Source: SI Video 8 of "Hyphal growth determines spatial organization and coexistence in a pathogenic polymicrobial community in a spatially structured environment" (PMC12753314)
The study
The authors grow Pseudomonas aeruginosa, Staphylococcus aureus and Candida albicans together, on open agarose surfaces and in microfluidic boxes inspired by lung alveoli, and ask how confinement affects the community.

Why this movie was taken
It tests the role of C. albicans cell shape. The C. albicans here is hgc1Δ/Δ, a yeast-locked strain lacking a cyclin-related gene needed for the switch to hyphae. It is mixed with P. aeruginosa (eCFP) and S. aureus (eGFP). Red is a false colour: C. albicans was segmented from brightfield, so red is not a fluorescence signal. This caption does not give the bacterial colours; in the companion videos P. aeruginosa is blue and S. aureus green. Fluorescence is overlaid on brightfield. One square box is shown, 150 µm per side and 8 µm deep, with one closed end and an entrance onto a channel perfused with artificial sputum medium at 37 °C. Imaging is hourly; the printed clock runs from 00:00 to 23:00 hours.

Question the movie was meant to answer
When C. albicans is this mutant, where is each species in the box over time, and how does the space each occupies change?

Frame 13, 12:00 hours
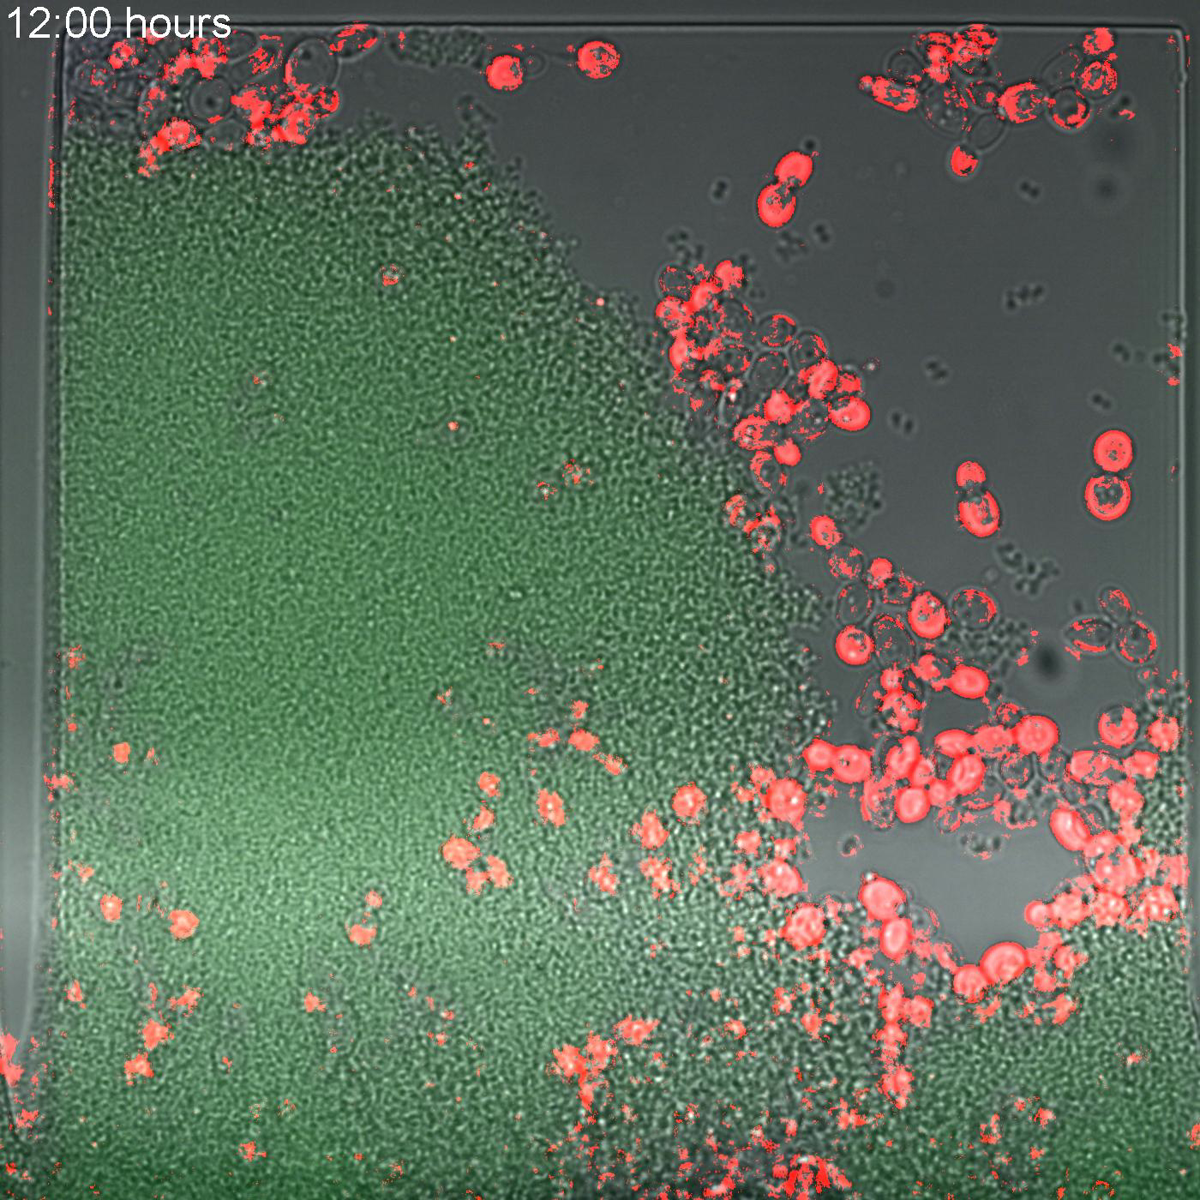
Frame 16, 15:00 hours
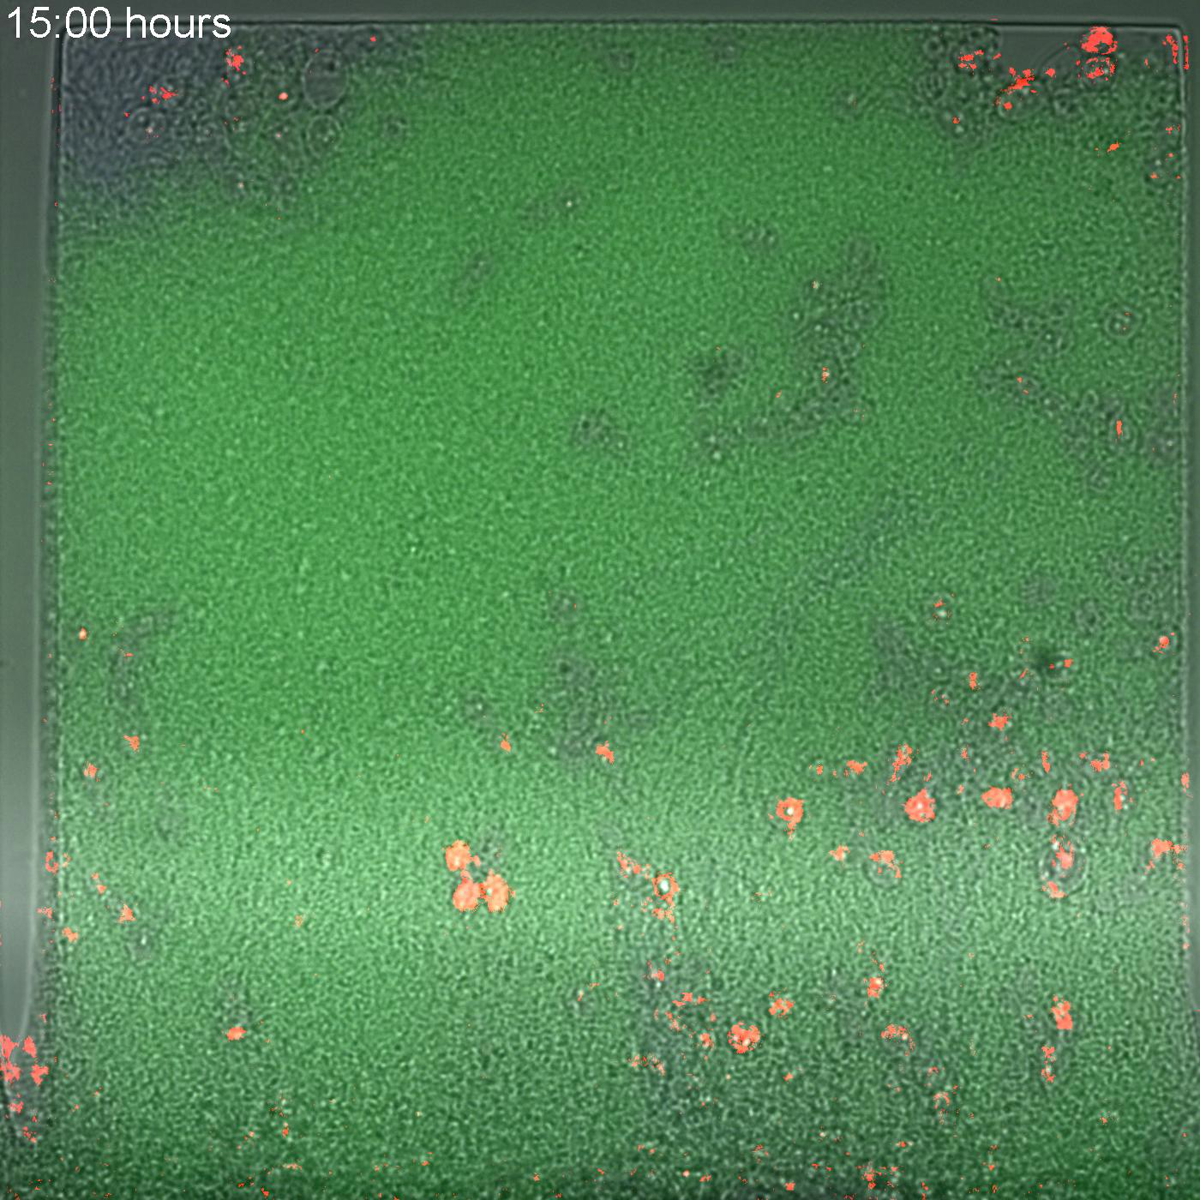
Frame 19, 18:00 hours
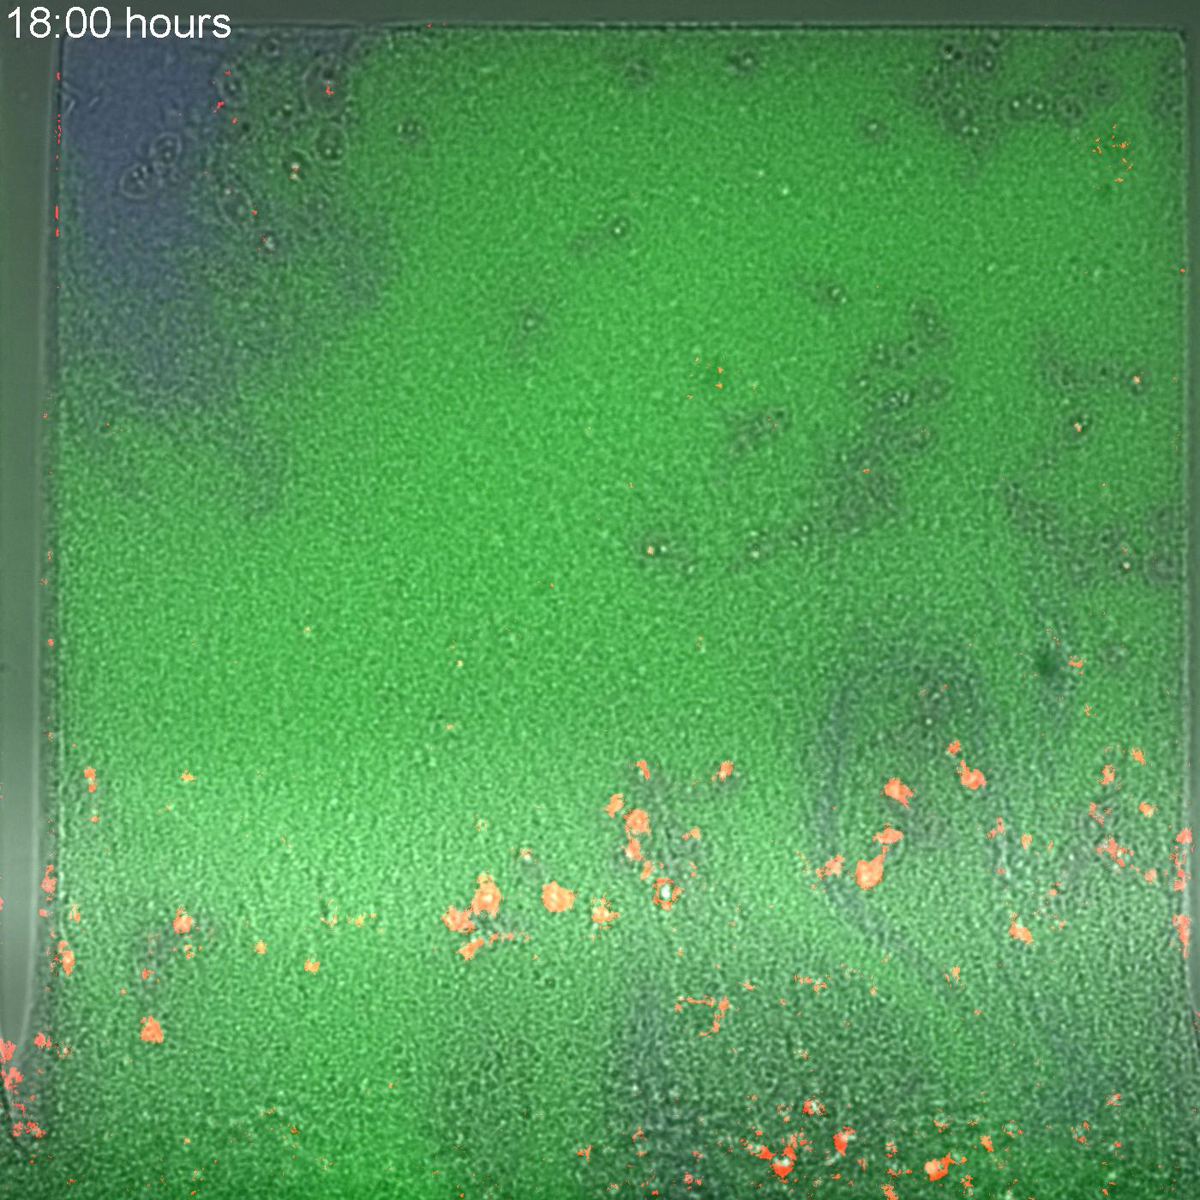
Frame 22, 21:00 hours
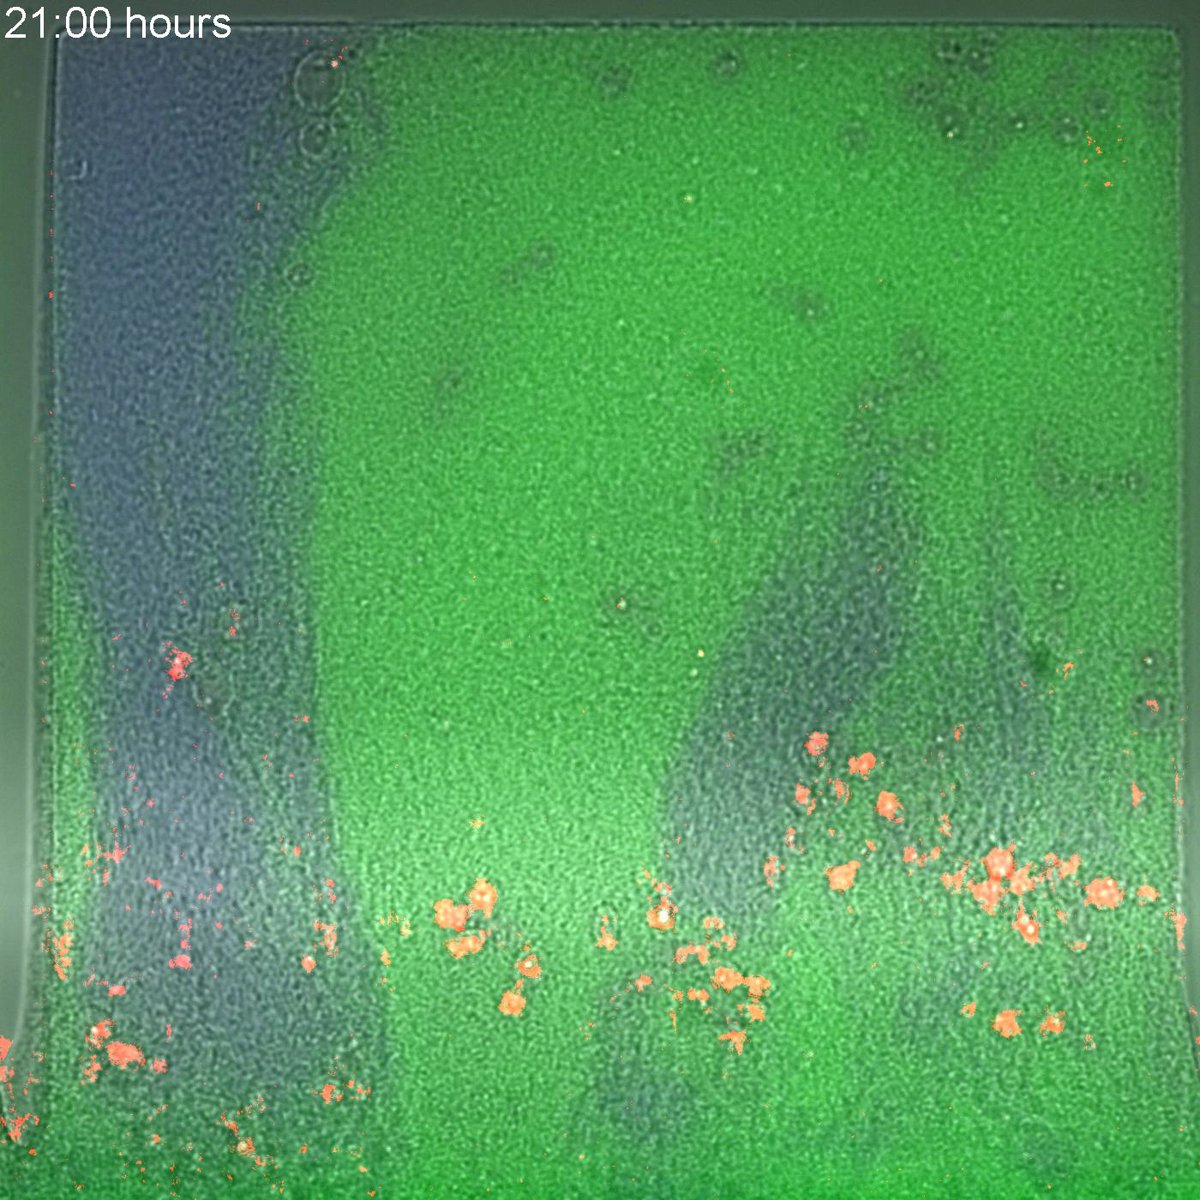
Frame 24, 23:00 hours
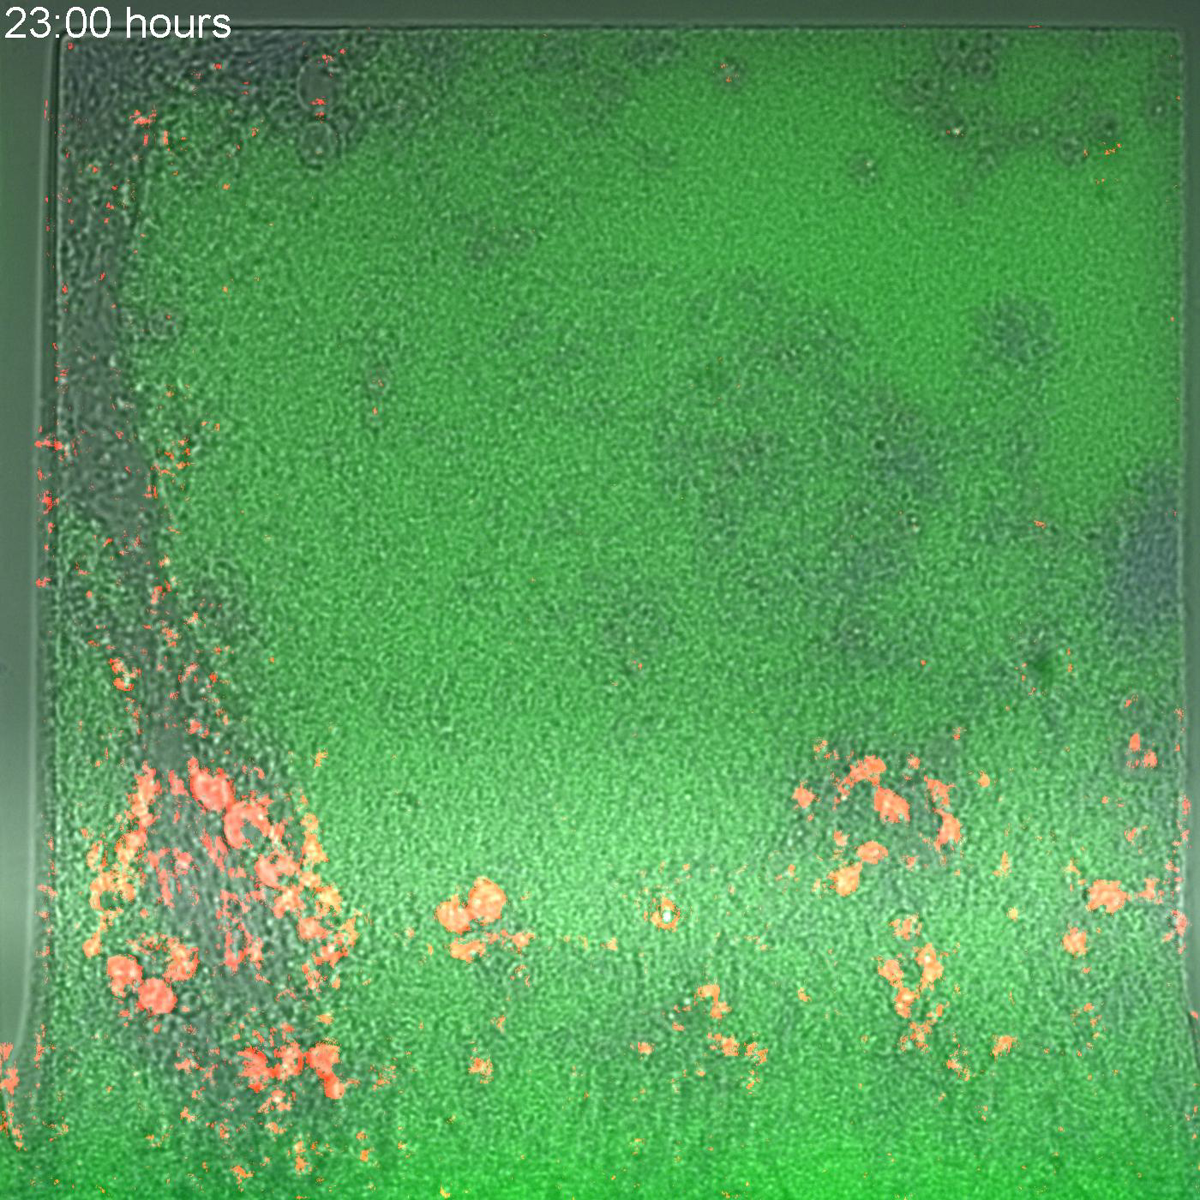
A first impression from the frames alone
Two separate P. aeruginosa streams are lost in the same hour. Frames: at 21:00 both the long side-wall lane and the opposite wedge carry eCFP. At 22:00 the lane is at background with scattered cells where rods had been packed, the wedge has dispersed, and the surrounding S. aureus looks coarser. At 23:00 a different eCFP patch stands at the far side wall. Inference: the streams lie tens of µm apart within S. aureus, so simultaneous loss points to a box-wide trigger such as a pressure or flow change, global loosening of the pack, or a diffusible signal, rather than each stream exhausting itself. The new patch argues against a general eCFP or exposure failure. The companion box without fungus also loses its streams suddenly, so this may be a recurrent discharge of the bacterial pair.

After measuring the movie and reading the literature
Bacterial streams vanish together late in the experiment
In 2 of 6 boxes compared, packed streams of Pseudomonas broke up within about an hour after some 20 hours of growth while neighbouring Staphylococcus mostly stayed; the cause is untested, and the authors already exclude this late period because biofilm in the feeding channel disturbs the boxes.

What cannot be tested comes first: with hourly frames, no channel image and no flow log for these boxes, neither the trigger nor the order of the losses can be established.

The loss is real. By 21:00 Pseudomonas aeruginosa fills a long lane on the left and a wedge on the right, with two weaker patches at the mouth. At 22:00 all four of four regions have fallen, the lane from mean b-r 25.9 to 1.7 and the wedge from 17.0 to 3.7, after hours of growth. Brightfield agrees: a packed lane becomes open medium with scattered cells. Focus, repetition and drift do not explain it. One correction: the new far-wall patch is already brightening at 22:00.

The box-wide trigger is only partly supported. S. aureus texture rises about 1.2-fold out to 30 um from the streams but 1.06-fold at 30-50 um, and the far-wall patch grows through the same hour. Against a purely local event, S. aureus green dims across most of the box in that step.

The event repeats in 1 of 5 other movies. In SI Video 3, without fungus, blue area goes 8467, 816 and 1 um2 at 19, 20 and 21 h, so it is staggered there. In four of four other boxes P. aeruginosa persists to the end. Both wild-type boxes with S. aureus and no hyphae lose their streams and both with hyphae do not, but two against two, possibly from separate experiments, proves nothing. The mexT box shows reversible loosening near the mouth.

The source paper gives the sober context. Observation is limited to 20 h because channel biofilm begins to influence the boxes, and SI Fig. 3 shows it being peeled off by flow with box contents. Published frames of these two boxes stop at 18 h, also in the blue-only copies. The nearest biology, PAO1 dispersion, is active escape that leaves voids and can show in the effluent 15-20 minutes after induction, but in single-species biofilms about five days old.

Commitment: a channel-linked disturbance, about 55%; spontaneous dispersal or unjamming, about 30%; lysis, signal failure or chance, the rest. Against the first: four boxes pass 20 h unharmed, S. aureus stays, and green at this mouth rises instead of falling. What is left as new is narrow: selective loss of P. aeruginosa in two boxes, cause untested. The authors' hourly images of 100 boxes and their 10x channel scans could decide it.

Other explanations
1. Spontaneous dispersal or unjamming of P. aeruginosa without a channel event, about 30%. FOR: selective loss; present in 2 of 2 boxes with wild-type P. aeruginosa and S. aureus but no hyphae, absent in 2 of 2 wild-type boxes with hyphae; reversible mouth-side loosening in the mexT box at 19-21 h (b-r 79, 65, 75). AGAINST: four regions in one hour; wide green dimming; late timing. Two boxes are too few for the hyphae contrast.
2. Wholesale peel-off exactly as in SI Fig. 3: included in the 55% only in weakened form, since S. aureus stays. In SI Video 3 mouth green does fall, 112.6 to 91.7, which supports it there.
3. Lysis (for example prophage), about 8%: fast and selective with some residue; no dead-cell marker, so untested.
4. eCFP, exposure or focus failure alone, under 3%: voids, new eCFP patch and sharp walls argue against. Dimming of surviving cells may contribute.
5. Independent losses by chance, about 4%: hourly frames cannot exclude it.
6. A box-wide diffusible signal: untested; the growing far-wall patch argues against, the wide green dimming does not.

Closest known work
PMC12753314 (source, opened): late loss of box contents by flow, same device and period. Differs: whole contents leave, not mainly P. aeruginosa.
PMC10746223 (opened in passages): PAO1 biofilm dispersion as active escape, native form leaving central voids; a sharp rise in effluent 15-20 min after an inducer. Same: fast evacuation leaving voids. Differs: single species, about 5-day biofilms, known inducers.
Abstract openings only: PMC13584717 and PMC8459498 (dispersed-cell motility; dispersal on reduced oxygen or nutrients); PMC10710452 (explosive lysis in Burkholderia streamers).
Left as new: in 2 boxes, loss of P. aeruginosa from streams inside an S. aureus pack that itself stays. Searches gave no direct match.

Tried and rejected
Repeated frame, focus loss, stage shift: rejected. Pure eCFP failure: rejected. My earlier statement that the effect was not box-wide is narrowed: coarsening is regional, but green dimming reaches most of the box. Patch-matching of yeast to test whether the pack moved was inconclusive (c 0.19-0.56). The rise in red pixels in the lower left (0.029 to 0.165) may be uncovered, imported or mis-segmented yeast and is not used. The blue-minus-green measure for other movies is a presence check only, since red and green overlap it.

